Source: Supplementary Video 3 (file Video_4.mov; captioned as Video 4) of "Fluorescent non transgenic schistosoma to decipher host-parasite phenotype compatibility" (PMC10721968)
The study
The authors test fluorescent cell-tracker dyes on miracidia, the free-swimming larvae of the parasite Schistosoma mansoni that infect the snail Biomphalaria glabrata, as a way to follow parasites without genetic modification.

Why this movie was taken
It is part of the description of dye exposure of live larvae. Miracidia (not transgenic) are in a 1.5 ml tube with CMFDA, seen under a fluorescence stereo-microscope, in a single panel. CMFDA enters cells and is converted by intracellular esterases into a green fluorescent compound that is retained. Dye concentration, exposure time, frame interval and scale bar length are not stated for this movie.

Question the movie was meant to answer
What do the miracidia look like and how do they behave in the tube during exposure to the dye?

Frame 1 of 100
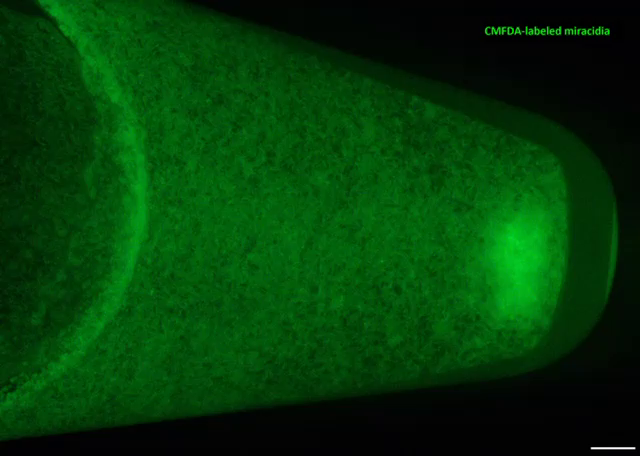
Schistosoma mansoni miracidia are non-feeding larvae, known to be roughly 150 µm long, that swim on stored glycogen for only hours while seeking a Biomphalaria snail. Beating cilia on their epidermal plates drive them; beneath lie muscle, a neural mass, anterior glands used in penetration, and the germinal cells that found the next generation. CMFDA tests these cells' chemistry: intracellular esterases unmask its fluorescence, and its chloromethyl group binds thiols, largely glutathione, trapping the product inside. The movie asks whether larvae take up the dye and keep swimming in it.

Here the larvae appear extremely crowded, giving the liquid a fine, mottled fluorescence from the curved meniscus to the tube tip, with few individuals resolvable. That fits widespread labelling, but hydrolysed dye in the water could contribute to the haze, so signal per larva cannot be judged. The brighter meniscus may reflect larvae gathering at the surface, as S. mansoni miracidia tend to swim upward and toward light, although a curved liquid edge also brightens optically. The intense patch near the tip could be settled larvae or debris, or concentrated light. One frame cannot show swimming; shifting texture in later frames would reveal it.

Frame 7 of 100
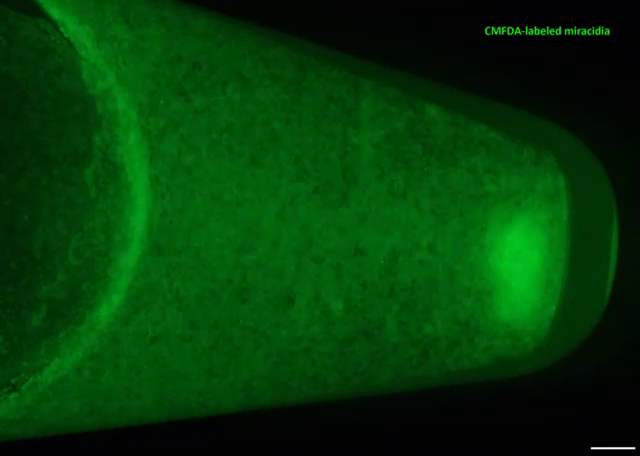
The miracidia are probably swimming in the dye: the fine mottling throughout the liquid reshuffles from frame to frame while the tube and meniscus stay still, and no common drift suggests the whole suspension is being carried along. That would fit many larvae, each driven by its own cilia on its own heading, which needs ATP from stored glycogen and working neuromuscular steering. However, the grain also softens and partly returns between frames, as video compression does, so no single larva can be followed and neither speed nor the fraction swimming can be read.

The larger pattern holds. The meniscus band and the intense patch near the tip keep their place and roughly their brightness, so there is no sign of net migration or of further dye conversion over this short interval. A patch this steady favours settled material or concentrated light over a loose swarm, though larvae entering and leaving at equal rates could also maintain it.

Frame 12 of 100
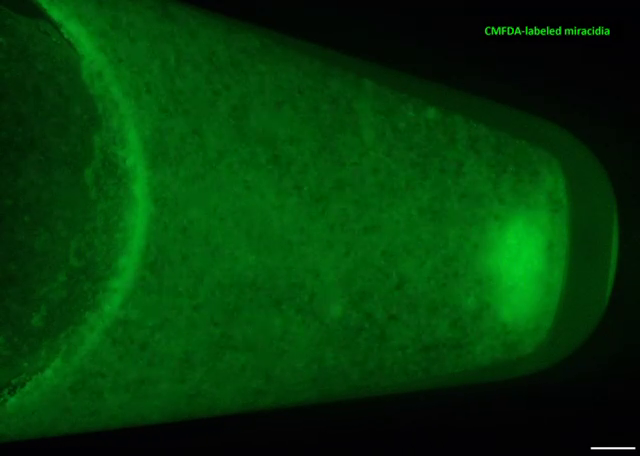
The miracidia still appear to be moving in place as a population, with no net redistribution: the fine mottling between meniscus and tip keeps rearranging without a shared direction, which fits larvae swimming on independent headings and exchanging places. A few brighter spots, one in mid-liquid and some along the tapering wall, hold their positions while the grain around them changes. This argues against tube shake or bulk flow as the cause, although compression still alters faint grain more than bright spots. The fixed spots could be immobile larvae, egg debris or marks on the plastic; nothing here separates these.

The patch near the tip frays slightly at its margin, but its core stays put and about as bright. The margin change is no larger than frame-to-frame flicker, so it does not show larvae leaving or joining. Overall fluorescence does not clearly rise, giving no visible sign of further esterase conversion over this interval.

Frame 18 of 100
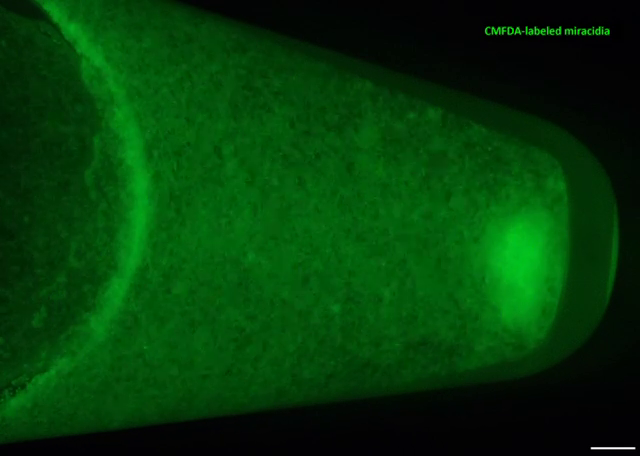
One object, probably a miracidium, can now be followed: a small, sharp point moves through the liquid toward the meniscus and the tube wall in short, similar steps over about six frames, on a smooth path. Random flicker would not keep such a course, and the two mid-liquid spots stay in place meanwhile. Debris carried by a current would also fit.

The rest of the population probably swims too. The mottling between meniscus and tip is replaced within two or three frames, without a shared direction, whereas faint texture in the plastic wall lasts longer, so compression alone does not account for it. S. mansoni miracidia are known to swim at 2.2–2.4 mm per second (PMC3040701), about fifteen body lengths, in nearly straight lines (PMC4931419). The frame interval is not given, so the object's speed cannot be compared with this.

The meniscus band and tip patch persist, and fluorescence shows no sustained rise, so further dye conversion is not detectable.

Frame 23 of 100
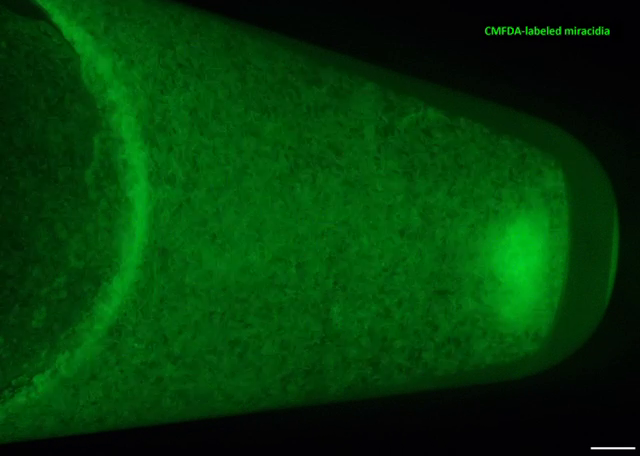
The object that is probably a miracidium changes course: its movement toward the tube wall stops, it slows, and over these frames it bends round toward the meniscus. A larva steering with its cilia and body muscle would turn this way without touching anything, but an eddy carrying debris could curve as well.

Elsewhere the larvae probably keep swimming without a shared heading: the mottling between meniscus and tip turns over from frame to frame, with short, curved streaks at mixed angles, clearest near the meniscus. The streaks sharpen and soften in alternate frames, a compression effect, so they do not show larvae speeding up or pausing.

The mid-liquid bright spot looks looser at the end but keeps its place and remains brighter than its surroundings. An immobile larva, lodged debris or a mark on the plastic would all fit.

The meniscus band and tip patch persist without sustained brightening, so neither net migration nor further CMFDA conversion is detectable.

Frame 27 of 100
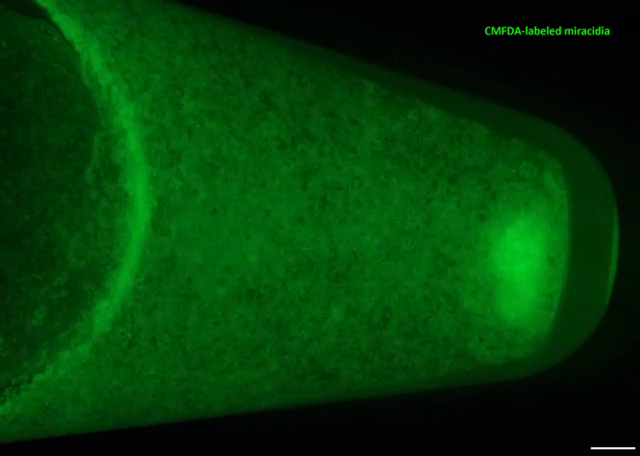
The probable miracidium, having turned, now travels toward the meniscus: the sharp point advances a short step per frame, with one faint frame, while its distance to the surface shrinks. Its smooth approach suits forward swimming, although a current toward the surface could carry debris on the same path.

The other larvae show no new collective behaviour. The mottling between meniscus and tip keeps being replaced without a common direction, as expected if many are swimming independently on ciliary power. Fine grain fades and returns through compression, so its contrast cannot measure how active they are.

Two faint, bright places in mid-liquid, one compact and one looser, stay put while the surrounding texture changes. Immobile larvae, lodged debris or marks on the plastic remain possible.

The meniscus band persists, and the tip patch changes only slightly at its edge. With no sustained rise in fluorescence, the larvae show neither net migration nor detectable further CMFDA conversion.

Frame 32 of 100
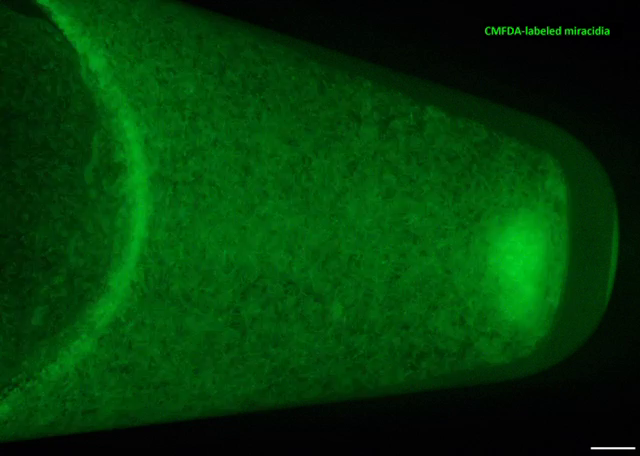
The probable miracidium closes on the meniscus: the sharp point continues along its curved course and comes near the liquid-facing edge of the band by the end of the interval. S. mansoni miracidia are known to swim upward and toward light, which would bring larvae to the surface, but one approach is not evidence of such guidance.

The population probably continues its uncoordinated swimming: the mottling between meniscus and tip is again replaced without a shared direction. Short, fine threads lie at mixed angles in the last frame. They sharpen all at once across the whole tube, even in the dim area beyond the meniscus, which points to a compression refresh rather than a sudden burst of ciliary activity. The smoother, slightly broader tip patch in that frame is not evidence of settling for the same reason.

The compact mid-liquid spot remains in place, while the looser one nearer the meniscus dims. The meniscus band persists and fluorescence does not clearly rise, so neither net migration nor further CMFDA conversion is detectable.

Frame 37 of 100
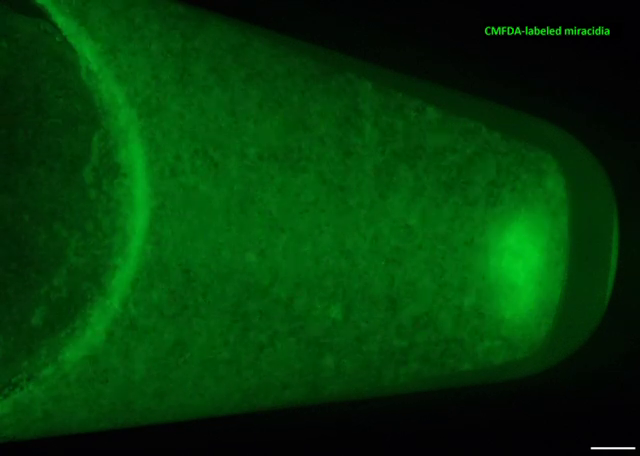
The probable miracidium reaches the meniscus: the sharp point is faint for a few frames as it nears the band and then appears as a bright point on the liquid-facing edge. The link across the faint frames rests on its smooth path, so it is likely rather than certain. Contact with the water surface would present a swimming larva with a barrier.

The other larvae show no change in collective behaviour: the mottling between meniscus and tip still turns over without a common direction, as expected for separate headings under ciliary power. The fine threads seen at the last refresh fade across the whole tube within a few frames, so the smoother texture now is not evidence that larvae are slowing or tiring.

The looser mid-liquid spot becomes clearer again at its earlier place, and the compact one stays put; immobile larvae, debris or marks on the plastic all still fit.

The tip patch does not grow or brighten, so the larvae show neither gathering there nor detectable further CMFDA conversion.

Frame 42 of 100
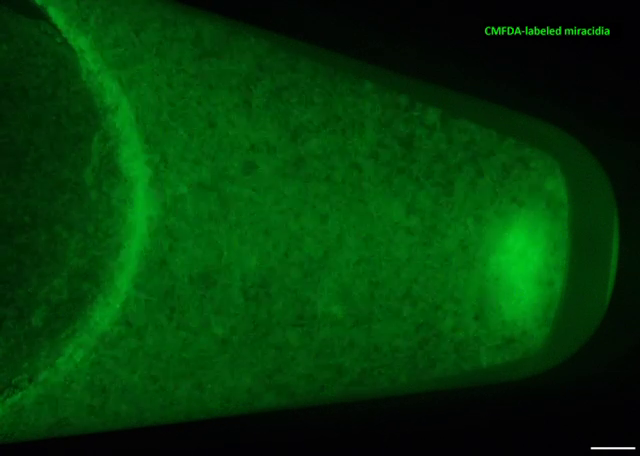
The probable miracidium stays at the meniscus: the bright point remains almost in one place on the band's liquid-facing edge through these frames, after approaching it steadily. A larva held or probing against the surface would pause like this, and S. mansoni miracidia are known to change direction on contact with obstacles (PMC4931419). A particle caught at the surface would also stop here.

The band's edge frays into short projections while the band itself stays in place. Similar fraying occurred earlier, so it cannot be tied to this contact, and compression also reshapes the edge.

The population probably keeps swimming on separate headings, as the mottling is still replaced without a shared direction. The compact mid-liquid spot looks more diffuse but keeps its place. The tip patch changes only at its margin, and fluorescence shows no sustained rise, so net migration and further CMFDA conversion remain undetectable.

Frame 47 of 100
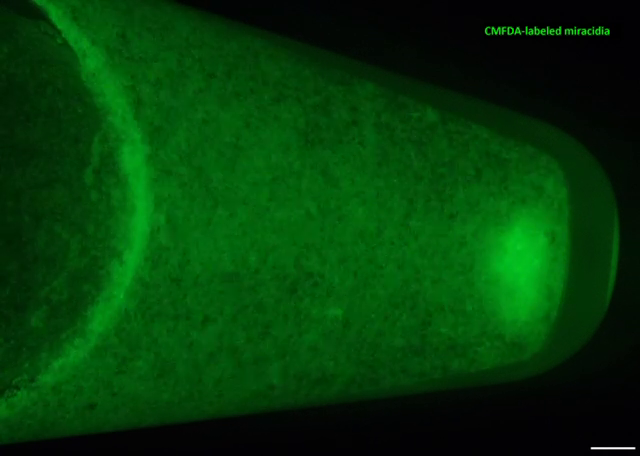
The probable miracidium moves again: the bright point leaves its resting place and travels along the liquid-facing edge of the meniscus in small steps, away from the nearby tube wall. A ciliated larva that meets the surface and swims on would slide along it in this way. Surface flow could also carry a particle, so this supports swimming without proving it.

The other larvae show no new collective behaviour: the mottling between meniscus and tip is replaced from frame to frame without a shared direction, still fitting independent ciliary swimming. The meniscus edge, frayed at the start, becomes smoother within a few frames, a change quick enough to be flicker.

The mid-liquid spot sharpens, fades and returns as a short streak at nearly the same place. An immobile larva or debris, intermittently masked by larvae passing in front or by compression, would both fit.

The tip patch keeps its core and brightness, and overall fluorescence does not rise, so neither settling nor further CMFDA conversion is detectable.

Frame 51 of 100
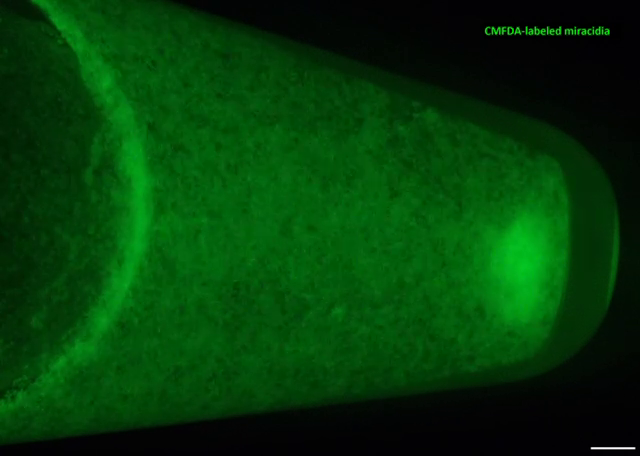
The probable miracidium keeps following the meniscus: the point, now faint against the bright band and not distinct in every frame, lies a little farther along the liquid-facing edge each time it is seen. Its slow progress beside the surface suits a larva sliding along a barrier, although a particle moved by surface flow remains possible.

The other larvae show no new collective behaviour. The mottling between meniscus and tip is again replaced from frame to frame without a shared direction, which still fits independent ciliary swimming, although its contrast rises and falls across the whole tube as compression does.

The mid-liquid spot stays visible throughout, changing outline but keeping its place, and the bright points along the tapering wall also hold their positions. Whatever these objects are, they are not swimming freely, but immobile larvae cannot be told from debris or marks on the plastic.

The tip patch persists without lasting change, so neither settling nor further CMFDA conversion is detectable.

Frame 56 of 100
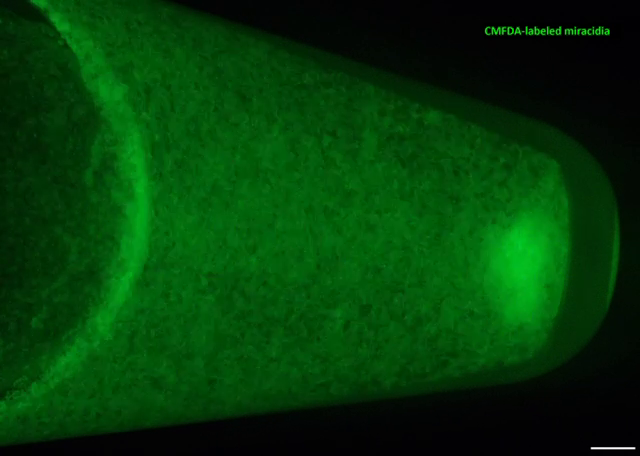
The probable miracidium continues along the meniscus edge: the point is clear in some frames, lost against the band in others, and lies farther from the tube wall at the end than at the start. Nothing suggests that it has entered or merged with the band.

The other larvae show no new collective behaviour: the mottling between meniscus and tip still turns over without a common direction, which fits independent swimming on ciliary power. The third frame of this interval merely repeats the second, so the stillness there is not a pause by the larvae. The crisper texture at the end appears throughout the liquid at once, so it is more likely compression than a rise in activity.

The compact mid-liquid spot fades to a faint patch, while the looser one nearer the meniscus becomes clearer. Both remain at their earlier positions, so each seems to be a stationary object intermittently masked. Immobile larvae, debris and marks on the plastic all remain possible.

The tip patch persists without lasting growth or brightening, so neither settling nor further CMFDA conversion is detectable.

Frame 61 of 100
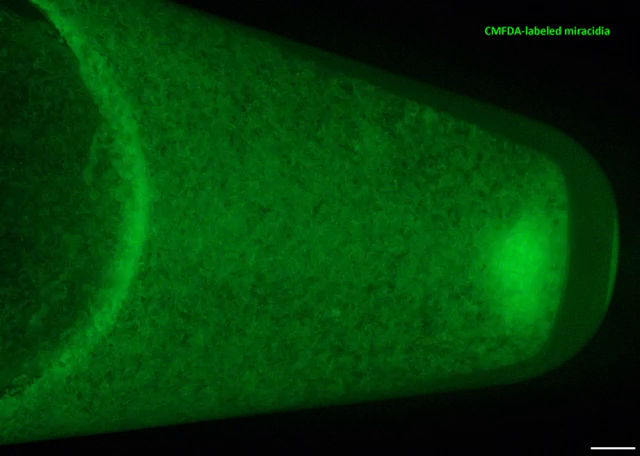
The probable miracidium begins to turn off the meniscus: the point, bright early in the interval and then faint, lies farther along the band's edge and finally on its liquid-facing side, its course bending toward the open liquid. Turning away after following a surface would suit a swimming larva, but the faint frames leave the exact moment uncertain.

The other larvae show no new collective behaviour: the mottling is replaced from frame to frame without a shared direction, which still fits independent swimming. In the last frame, fine threads sharpen throughout the liquid at once and the tip patch looks smoother and slightly broader. The same pairing appeared about 30 frames earlier and then faded, so a periodic compression refresh explains it better than a burst of ciliary activity or larvae gathering at the tip.

The compact mid-liquid spot brightens, dims and sharpens again without leaving its place, so it is not a freely swimming larva. Fluorescence shows no sustained rise, so neither net migration nor further CMFDA conversion is detectable.

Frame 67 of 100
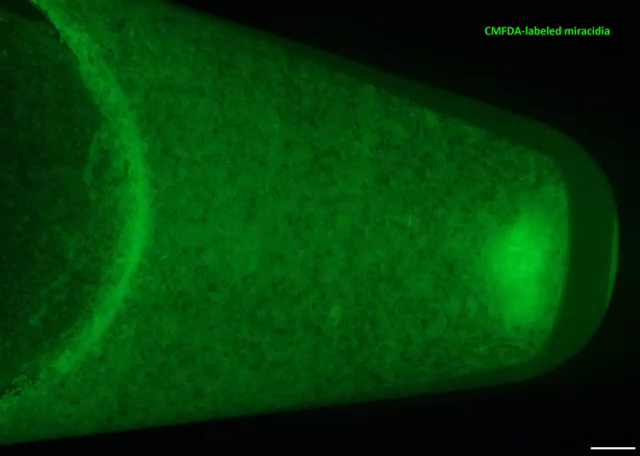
The probable miracidium leaves the meniscus and heads into the open liquid toward the tip: the sharp point separates from the band at the start and is visible in every frame, advancing in short, similar steps. Having reached the surface, followed it and now turned off it, the object behaves as a swimming larva deflected by a barrier would. The surrounding mottling does not shift along with it, which speaks against a current carrying both, although a flow at another depth could still move debris.

The other larvae show no new collective behaviour: the mottling still turns over without a shared direction, which fits independent swimming on ciliary power. The fine threads of the refresh soften throughout the liquid by the next frame, so the smoother texture is not evidence that larvae are tiring or being slowed by the dye.

The two mid-liquid spots change outline but keep their places. The tip patch changes only at its margin. Without a sustained rise in fluorescence, neither settling, net migration nor further CMFDA conversion is detectable.

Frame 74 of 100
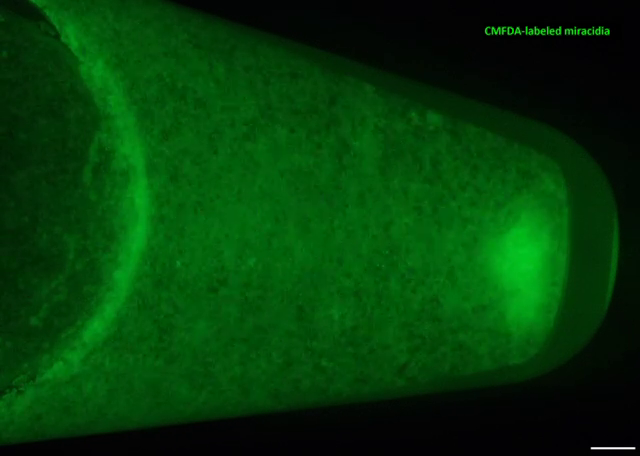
The probable miracidium swims on through the open liquid: the sharp point first continues obliquely away from the meniscus and then bends the other way, still gaining distance from the surface in short, similar steps. This gentle change of course gives the path a wavy form. Slightly wavy, otherwise nearly straight paths are known in S. mansoni miracidia (PMC4931419), so the movement suits ciliary swimming better than random jostling.

The other larvae show no new collective behaviour: the mottling is again replaced without a shared direction. The grain softens midway and partly returns throughout the liquid, a compression effect, so it does not show larvae pausing.

The compact mid-liquid spot fades into a diffuse patch, while the looser one nearer the meniscus becomes clearer. Neither changes place, so this is not dispersal or one larva travelling between the two sites.

The haze beside the tip patch varies slightly while its core and the meniscus band persist. With no sustained rise in fluorescence, neither settling, net migration nor further CMFDA conversion is detectable.

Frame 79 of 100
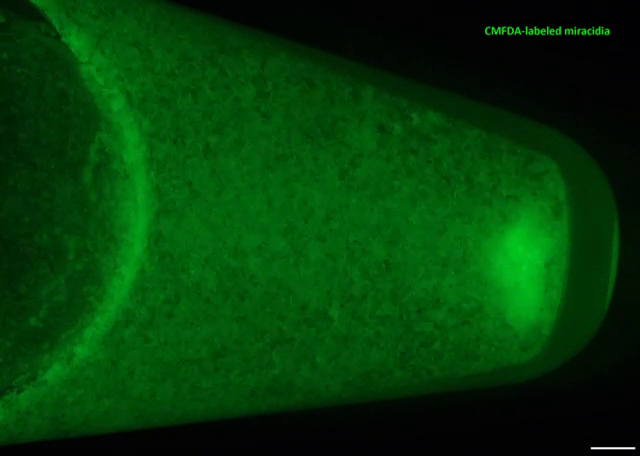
The probable miracidium keeps swimming toward the tip: the sharp point that came off the meniscus is visible in every frame, dimming slightly, and moves on in small, consistent steps along a smooth path. The compact and looser mid-liquid spots keep their places, so the tube and camera are not producing this movement. The surrounding mottling does not move with it either, which favours self-propulsion over a shared current. Debris drifting in a current at another depth is not excluded, and because the frame interval is unknown, neither its speed nor whether this larva swims more slowly than its neighbours can be judged.

The other larvae still show no collective change: the mottling between meniscus and tip turns over without a shared direction, which fits independent ciliary swimming. The grain is crisper in the last frame throughout the tube, more likely compression than increased activity.

The meniscus band and tip patch persist without sustained brightening, so neither net migration nor further CMFDA conversion is detectable.

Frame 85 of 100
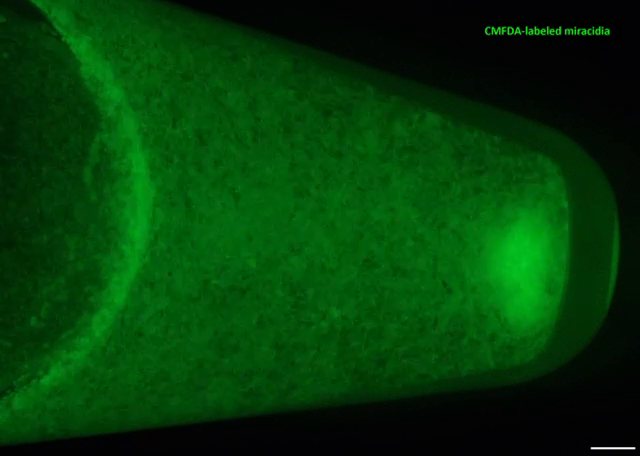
The probable miracidium continues without a break toward the tip: the point advances in every frame, now in slightly longer steps, and is drawn out along its direction of travel in the last frame. An elongated, motion-blurred larva would look like this, although the outline is close to the limit of what can be resolved. Holding one smooth course for so many frames makes chance flicker very unlikely and active swimming the simplest reading. Drifting debris is still possible.

The other larvae show no new collective behaviour: the mottling is still replaced without a shared direction, which fits separate headings under ciliary power. The grain softens and then sharpens throughout the liquid by the end, more likely compression than a change in ciliary activity. The compact mid-liquid spot again changes outline without leaving its place.

The meniscus band and tip patch persist without sustained brightening, so neither settling, net migration nor further CMFDA conversion is detectable.

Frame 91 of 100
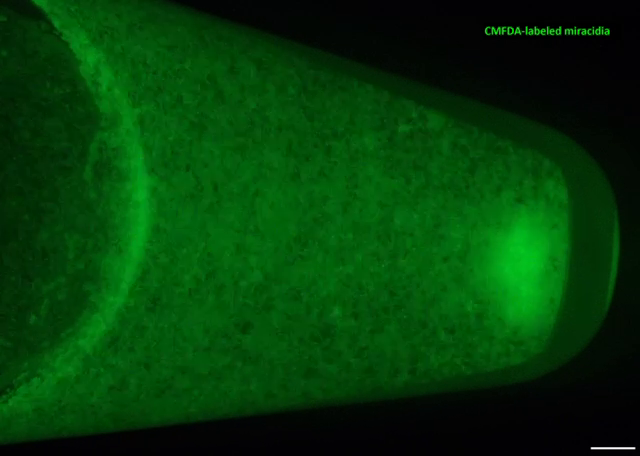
The probable miracidium moves on toward the tip, its path now levelling out: the point advances through these frames in similar steps, faint in some of them but again on the expected course each time. A larva rolling or changing depth could dim in this way, as could masking by others or compression. It remains the best candidate for a swimming larva.

A different, fainter point nearby stays at one place for about five frames and then becomes indistinct, and the compact mid-liquid spot also holds its place. The contrast shows that the advancing object is not following a general shift of the field. Immobile larvae, debris and marks on the plastic all fit the stationary ones.

The other larvae show no new collective behaviour: the mottling keeps being replaced without a shared direction, which still fits independent swimming on ciliary power.

The meniscus band and tip patch persist without sustained brightening, so neither settling, net migration nor further CMFDA conversion is detectable.

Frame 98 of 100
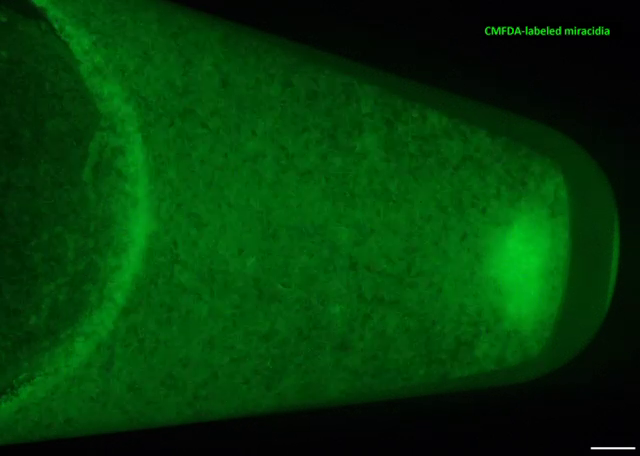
The probable miracidium passes between the meniscus and the compact mid-liquid spot as the movie nears its end: the point is weak for several frames, then returns on the expected course as a short streak that moves closer to the tip over the last three frames. The streak lies along its direction of travel, as a motion-blurred larva would. The link across the weak frames rests on its steady course.

The other larvae show no new collective behaviour: the mottling is still replaced without a shared direction, which fits independent swimming in the dye. Fine threads sharpen throughout the tube in the first frame and then fade. Similar sharpening came about 30 and 60 frames earlier, and such regular timing supports a compression refresh over bursts of activity.

The two mid-liquid spots stay in place, still compatible with immobile larvae, debris or marks on the plastic. The meniscus band and tip patch persist without sustained brightening, so no net migration, settling or further CMFDA conversion is detectable. Labelling per larva and the fraction swimming stay unmeasured.

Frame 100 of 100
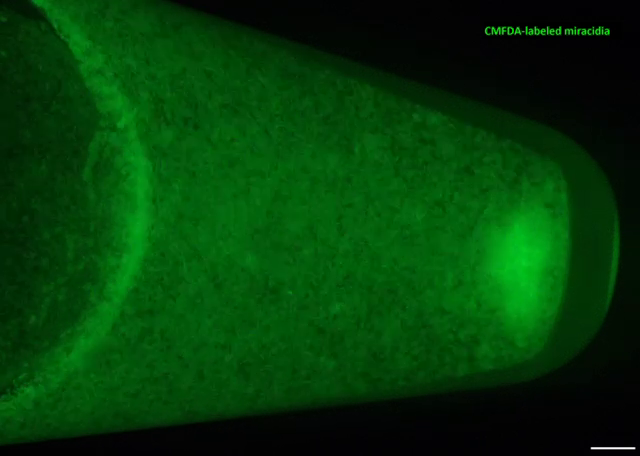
One larva is probably swimming steadily toward the tip: the small bright object continues in the same direction for two more frames, in short, similar steps, while the two mid-liquid spots stay in place. Since leaving the meniscus it has covered about a third of the distance from the surface to the tip, without the surrounding mottling moving along with it. Its outline changes from a streak to a compact point, which could be a larva turning in view or flicker. Its approach to the surface, pause, passage along it and return to the liquid all suit a swimming larva, but debris carried by a circulating current cannot be ruled out.

In the paper's movie of rinsed, labelled larvae, taken every 100 ms, larvae advance about one imaged body length per image. The interval here is not given, so whether these steps represent normal swimming is unknown.

The meniscus edge and tip patch change only within flicker. The movie ends with widespread fluorescence and probable swimming in CMFDA, but without net migration or detectable further conversion.

